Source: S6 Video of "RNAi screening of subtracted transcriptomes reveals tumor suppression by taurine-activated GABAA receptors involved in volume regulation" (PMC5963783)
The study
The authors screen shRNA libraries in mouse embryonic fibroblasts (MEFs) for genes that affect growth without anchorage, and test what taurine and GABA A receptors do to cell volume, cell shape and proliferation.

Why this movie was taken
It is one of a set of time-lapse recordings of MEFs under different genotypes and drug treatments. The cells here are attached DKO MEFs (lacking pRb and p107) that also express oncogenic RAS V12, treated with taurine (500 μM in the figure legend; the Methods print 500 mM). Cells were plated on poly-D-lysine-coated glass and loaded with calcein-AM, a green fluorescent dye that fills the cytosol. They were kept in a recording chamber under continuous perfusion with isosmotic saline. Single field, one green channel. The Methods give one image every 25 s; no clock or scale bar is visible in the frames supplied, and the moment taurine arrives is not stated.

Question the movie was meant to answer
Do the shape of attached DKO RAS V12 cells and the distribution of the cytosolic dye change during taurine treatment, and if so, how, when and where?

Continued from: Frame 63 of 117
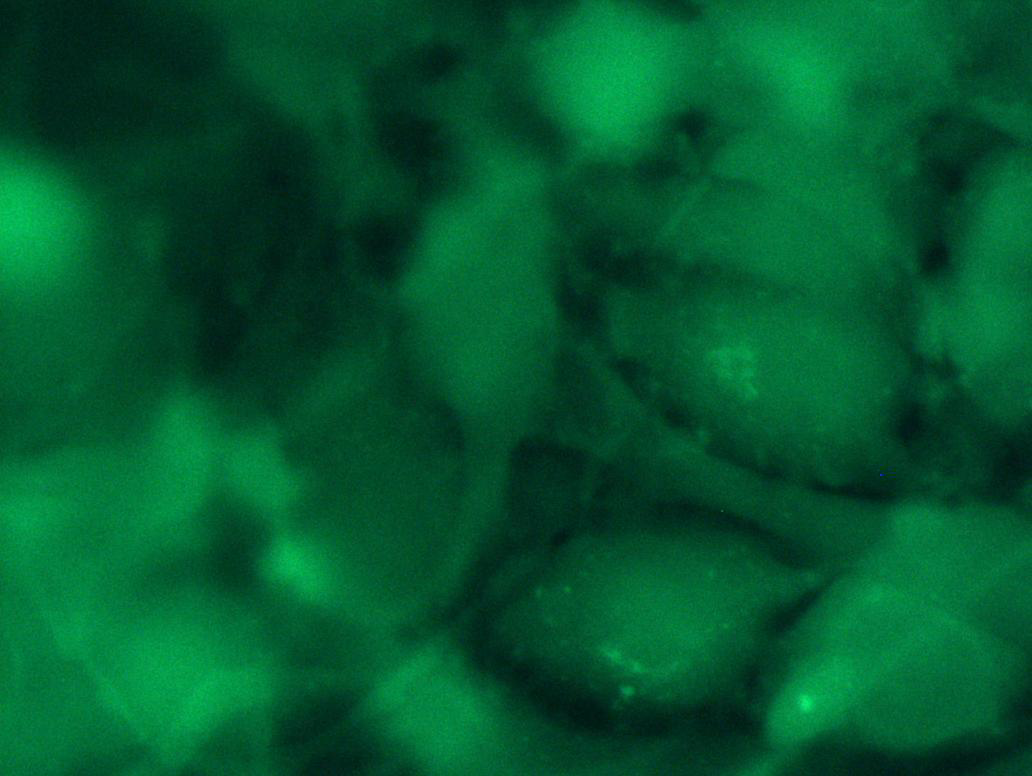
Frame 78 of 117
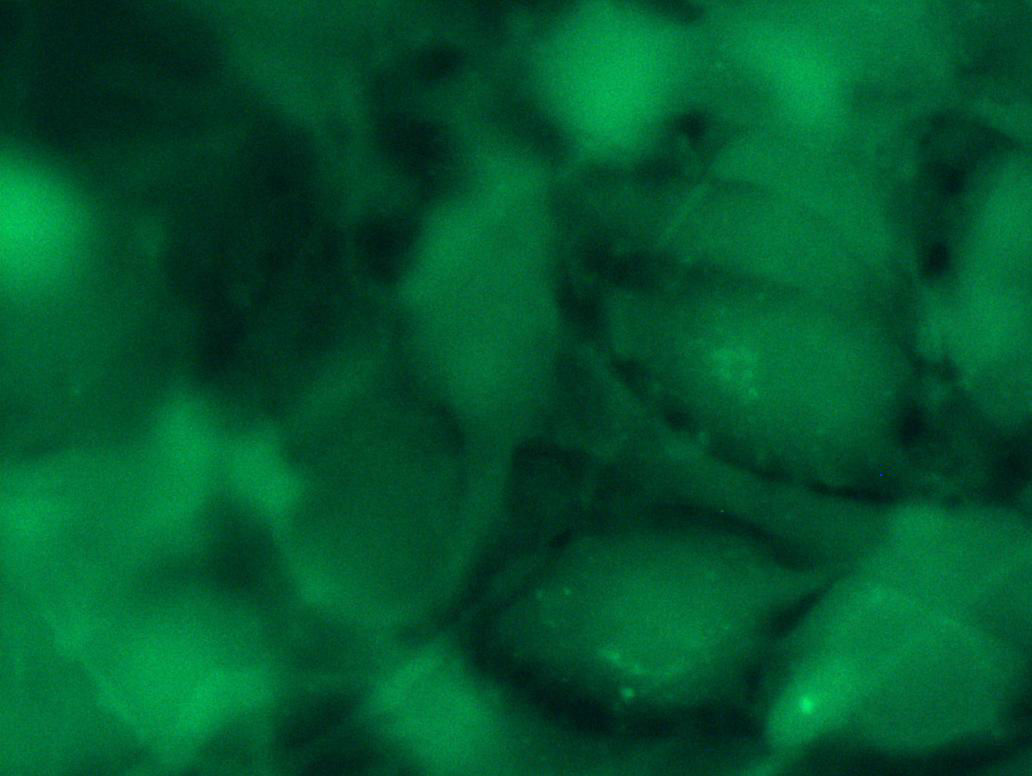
One pale, flat cell on the far side of the layer from the spindle cell's bright neighbour now shows the first clear local loss of calcein. A thick, dye-rich lobe at its margin keeps its brightness for the first 50 s or so, then dims steadily: about two fifths of its extra signal is gone after a further 2 min, and about 85% by the end of this interval, near 32 min. It shrinks nearly in place. Its outer side goes first, so the brightest remnant lies farther along the margin.

The lost dye does not reappear nearby. The pale cell's margin brightens by only about 1% for a minute and then dims again, and the sheet and the surrounding cells show no matching gain. Other cells and the spindle cell keep their outlines and brightness, so focus, bleaching or general dilution cannot easily explain it. Gradual leak of calcein from the lobe into the perfused saline is probably the simplest reading. A retracting lobe that drew its cytosol into the thin sheet should have brightened it, so that is less likely, although the dye could have spread too thinly to see. The lobe could also belong to an overlying cell.

My earlier notes followed mainly the spindle cell, so they cannot date this lobe's formation. A single cell's change, with no known arrival time, does not establish a taurine response.

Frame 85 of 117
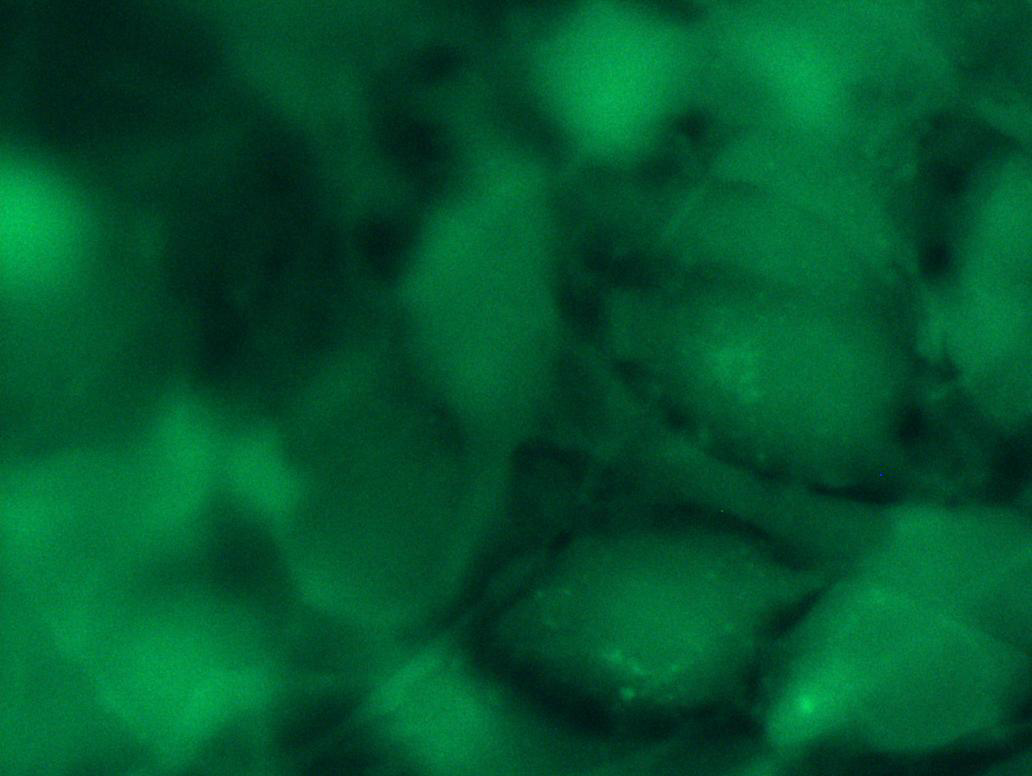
The fibroblasts hold their shape and dye over this 175 s interval, to about 35 min, and the collapse in the pale cell ends without spreading or reversing. The faint remnant of its lobe disappears in the first 25 s, at about 32.5 min, and after that the lobe's former site stays level. The margin stays in place, and the dye-rich projections beside it keep their form, apart from slight dimming at the lower corner. The event therefore looks local and finished, rather than the start of a layer-wide contraction or swelling.

Granules change gradually and not all alike. In the spindle cell, one of the pair at the end away from the neighbour fades while the other holds, and part of the lower-edge row becomes clearer; the perinuclear cluster in the cell above softens. Thin borders between the pale and spindle cells keep their place and soften slightly, if anything. Vesicle movement is possible, but a small focus shift past structures at different heights explains this better. With outlines and cytosolic calcein nearly steady, I see no shared response to taurine, though a small height change would go unseen.

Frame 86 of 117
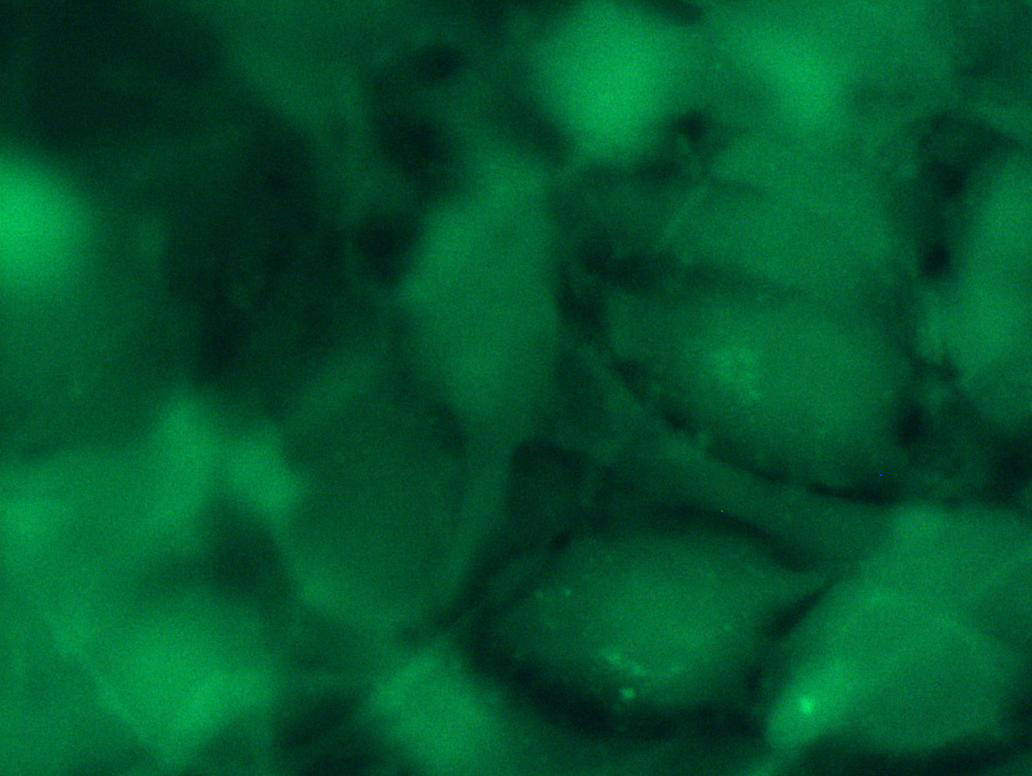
The fibroblasts keep their shape and dye across this 25 s step, about 35 min in, and the change in detail again looks like a focal jump rather than a taurine response. In the spindle cell, the granule that had dimmed at the end away from the neighbour brightens again beside its steadier partner and the lower-edge row stays put, while a granule along the lower border of the cell above disappears. The neighbour's compact spot sharpens slightly. In the distant part of the layer, dye-poor gaps deepen and cell borders emerge, and thin borders between the pale and spindle cells sharpen a little too. Cells would not be expected to shuttle vesicles and reshape borders in so many places at once.

The return of the far-end granule supports my earlier view that it had left focus, not lost dye. The pale cell's margin and adjoining dye-rich projections stay in place, so its lobe collapse remains isolated. Outlines show no shared swelling or shrinkage, though height is still unmeasured.

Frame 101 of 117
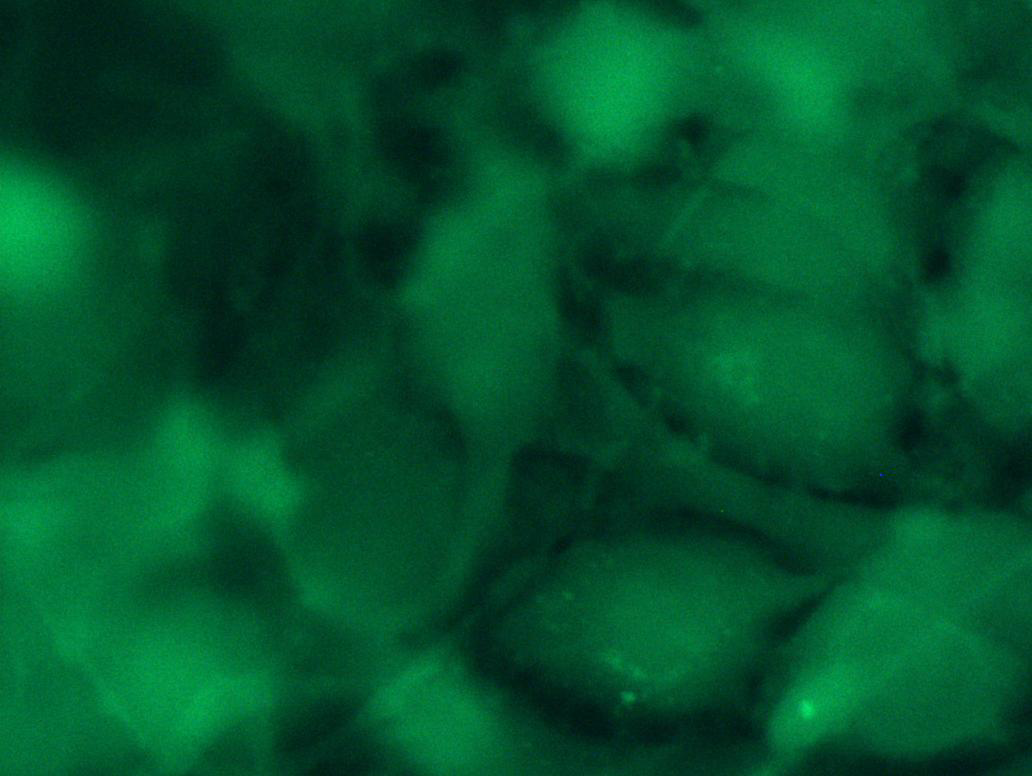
The fibroblasts stay spread and dye-filled through roughly another 6 min, to about 42 min, with no visible shape or volume response to taurine. The spindle cell keeps its outline, its tapered tip and the dye-poor gaps around it, and the neighbour keeps its straight margin and compact bright spot. The pale cell shows no second collapse and no recovery of its lobe, so that rearrangement still looks like a single local event.

Only fine detail changes, and gradually. The spindle cell's far-end granules dwindle and its lower-edge row softens, as does the perinuclear cluster in the cell above, while the pale cell's border and thin processes beside the spindle cell remain traceable or look slightly crisper. As before, slow focus drift explains this better than vesicles emptying. Nearly steady cytosolic calcein argues against major leakage or dilution, though taurine uptake or chloride flux balanced by volume regulation would be invisible here.

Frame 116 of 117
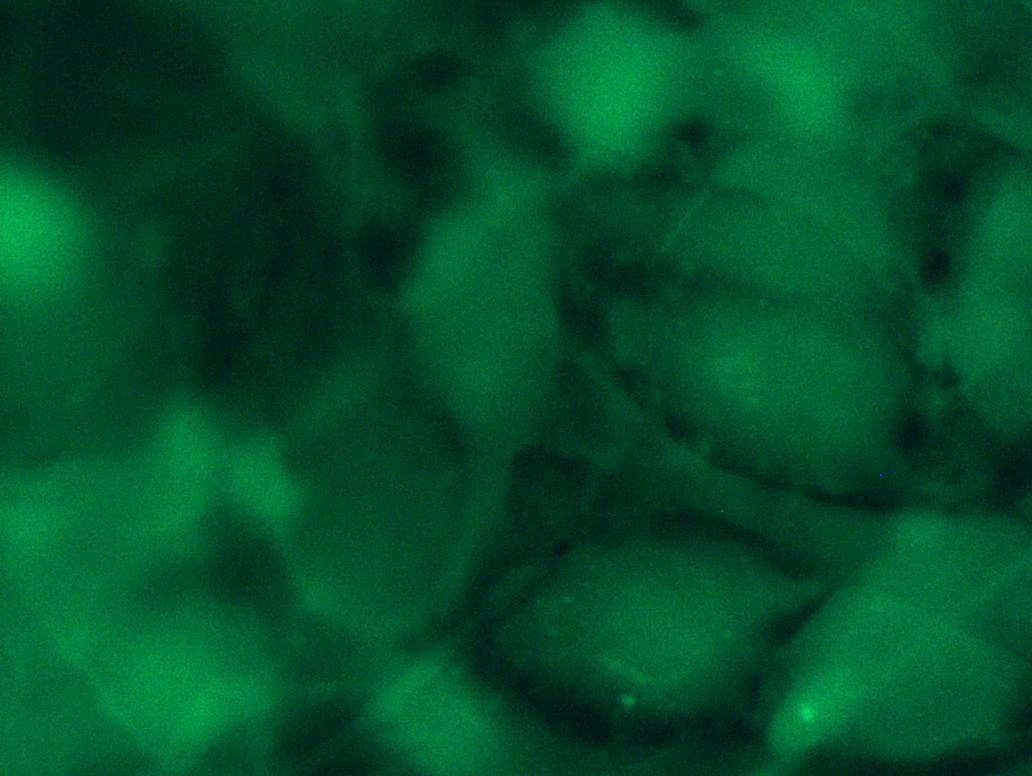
The fibroblasts end almost as they began: at about 48 min they are still spread, attached and filled with calcein, though dimmer, with no shared shape or volume response. The spindle cell keeps its outline, tapered tip and surrounding gaps, its neighbour keeps its straight margin and compact spot, and the pale cell neither rebuilds its lobe nor collapses further.

Fine detail changes little. The perinuclear cluster in the cell above smooths out and the spindle cell's lower-edge granules thin to a faint line. Its far-end pair stays visible at the same sites, and the thin processes and borders between cells hold their contrast. Structures at different heights passing through a drifting focal plane, with continued bleaching, explain this better than vesicle traffic. A single step near the start of the interval, in which the layer dims by between one and two percent together, again looks like a disturbance of the recording and not of the cells.

If taurine reached these cells, any uptake or chloride flux was probably small, balanced by volume regulation, or expressed in cell height, which this view cannot measure. Its unknown arrival time leaves a late response possible.

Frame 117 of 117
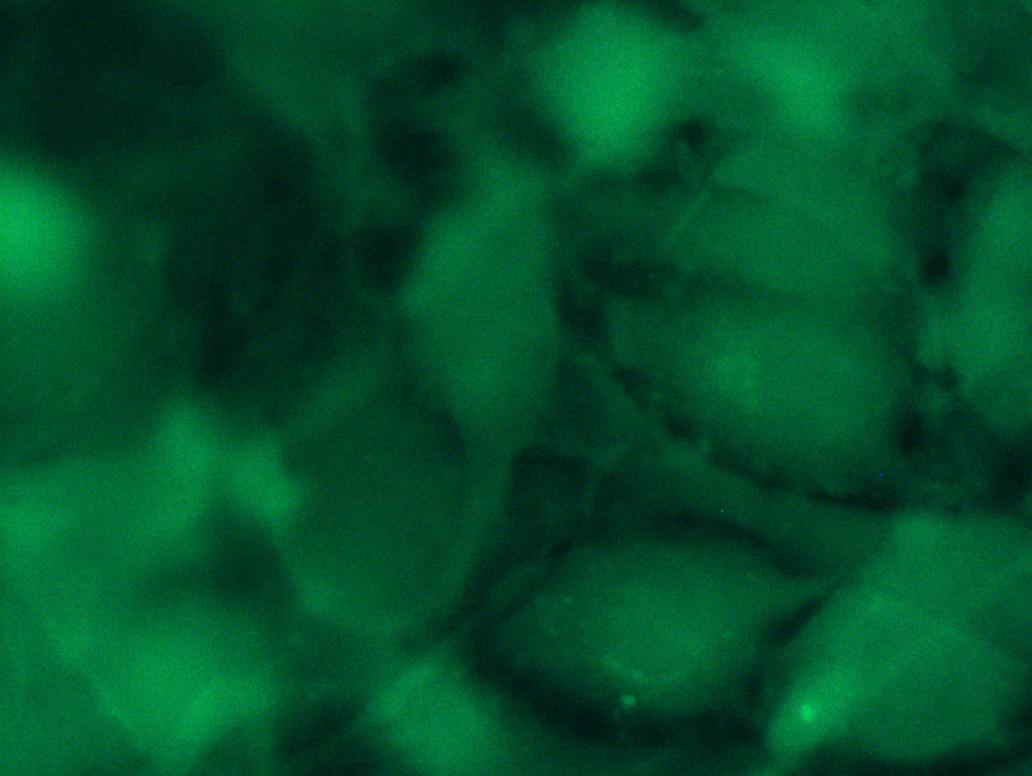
The fibroblasts do not visibly change over this last 25 s. They stay spread and dye-filled at about 48 min. The dye-rich projections beside the pale cell and the gap beneath them hold their form, so its lobe collapse remains a single local event. The spindle cell keeps its outline and tapered tip. Its granules and the compact spot in its neighbour stay in place with only slight softening, which is within the range of the focus changes seen before.

Across the whole recording, adhesion and cortical tension held, and the attached cells showed no shared rounding, blebbing, sideways swelling or abrupt redistribution of calcein. The dye did dim gradually, by about a fifth to two fifths depending on the cell, which bleaching and focus probably explain, though slow leak or dilution is possible. Firm attachment may have resisted any osmotic or chloride-driven volume change, or volume regulation may have offset it. Those are guesses: cell height was not measured, taurine's arrival is undated, and this movie alone has no untreated or detached cells for comparison.

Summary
These RAS V12-expressing fibroblasts lacking pRb and p107 keep their form by balancing adhesion, cortical actomyosin tension and cell volume. Volume depends on osmolytes and ions: taurine could enter through its transporter, or open GABA A chloride channels. Intact membranes hold cleaved calcein inside, so the dye reports cytosolic shape.

Over about 48 min the spindle cell, its neighbour and most surrounding cells stay attached and spread, without blebbing, rounding, evident sideways swelling or sudden dye loss. The spindle cell's width and length stay the same to within a few percent. Two local changes stand out. The spindle cell's vacuole fades within about 6 min and does not come back. In the pale, flat cell, a thick, dye-rich lobe at the margin, already present at the start, keeps its brightness until about 26.5 min, then loses its dye almost in place. It is gone by about 32.5 min and does not return.

Granule detail fades and returns abruptly at about 17.5, 26 and 35 min, probably with focus resets, and the granules hold their sites. Calcein dims gradually, by about a fifth to two fifths depending on the cell. Bleaching and focus are the simplest causes, although slow leakage or dilution is possible.

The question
Partly answered. Most attached cells show no clear change in shape or calcein distribution during the recording: the spindle cell's outline, tapered tip and surrounding gaps persist in frames 1, 28, 62, 85 and 117. The one clear loss of dye is local, with the pale cell's lobe present in frame 62, nearly gone by frame 78 and absent by frame 85. Granule changes are mostly explained by focus, as the return at frame 43 shows.

A companion recording of attached DKO MEFs without added RAS V12, described as responding to taurine, shows what a strong response looks like: from about its frame 97, near 40 min at the same frame interval, cells push out large, round, dye-rich blebs, and the field then loses most of its calcein within about 9 min. Nothing like that happens here by frame 117. Gradual dimming is not by itself a sign of response, because a companion recording with taurine plus Gabazine, described as lacking a response, also dims by about a quarter.

The movie cannot assign either the stability or the lobe collapse to taurine, because taurine's arrival is undated and the movie contains no untreated comparison. One focal plane also leaves cell height, and therefore small volume changes, unmeasured.

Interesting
1. The pale cell's lobe lasts at least 26 min, then loses its dye over about 6 min while its neighbours hold still, and no nearby gain in dye matches the loss. That favours leak from the lobe over cytosol being drawn into the thin sheet, though it could be part of an overlying cell. I am fairly sure it disappears, but unsure of the cause. Membrane and actin labels in confocal stacks with a membrane-leak dye, with and without taurine, would test this.

2. The spindle cell's vacuole starts about 23% darker than the cytosol around it, loses that contrast by about 6 min, and stays absent in frames 28, 43, 62, 85 and 117, although the granules flanking it return after focus resets. It may have shrunk, collapsed or fused through endosomal traffic. Confidence is moderate, because it could lie at another height. Fluid-phase dextran and z-stacks would show its fate.

3. The compact spot in the neighbour's tapered end stays put and becomes much sharper in one step at frame 63, as does a granule at the spindle cell's lower edge, and both remain distinct to the end while many granules fade. They most likely lie near the later focal plane, though they could be lysosomes that accumulate dye or resist bleaching. Confidence is low. A lysosomal marker, z-stacks and a bleaching control would distinguish these.

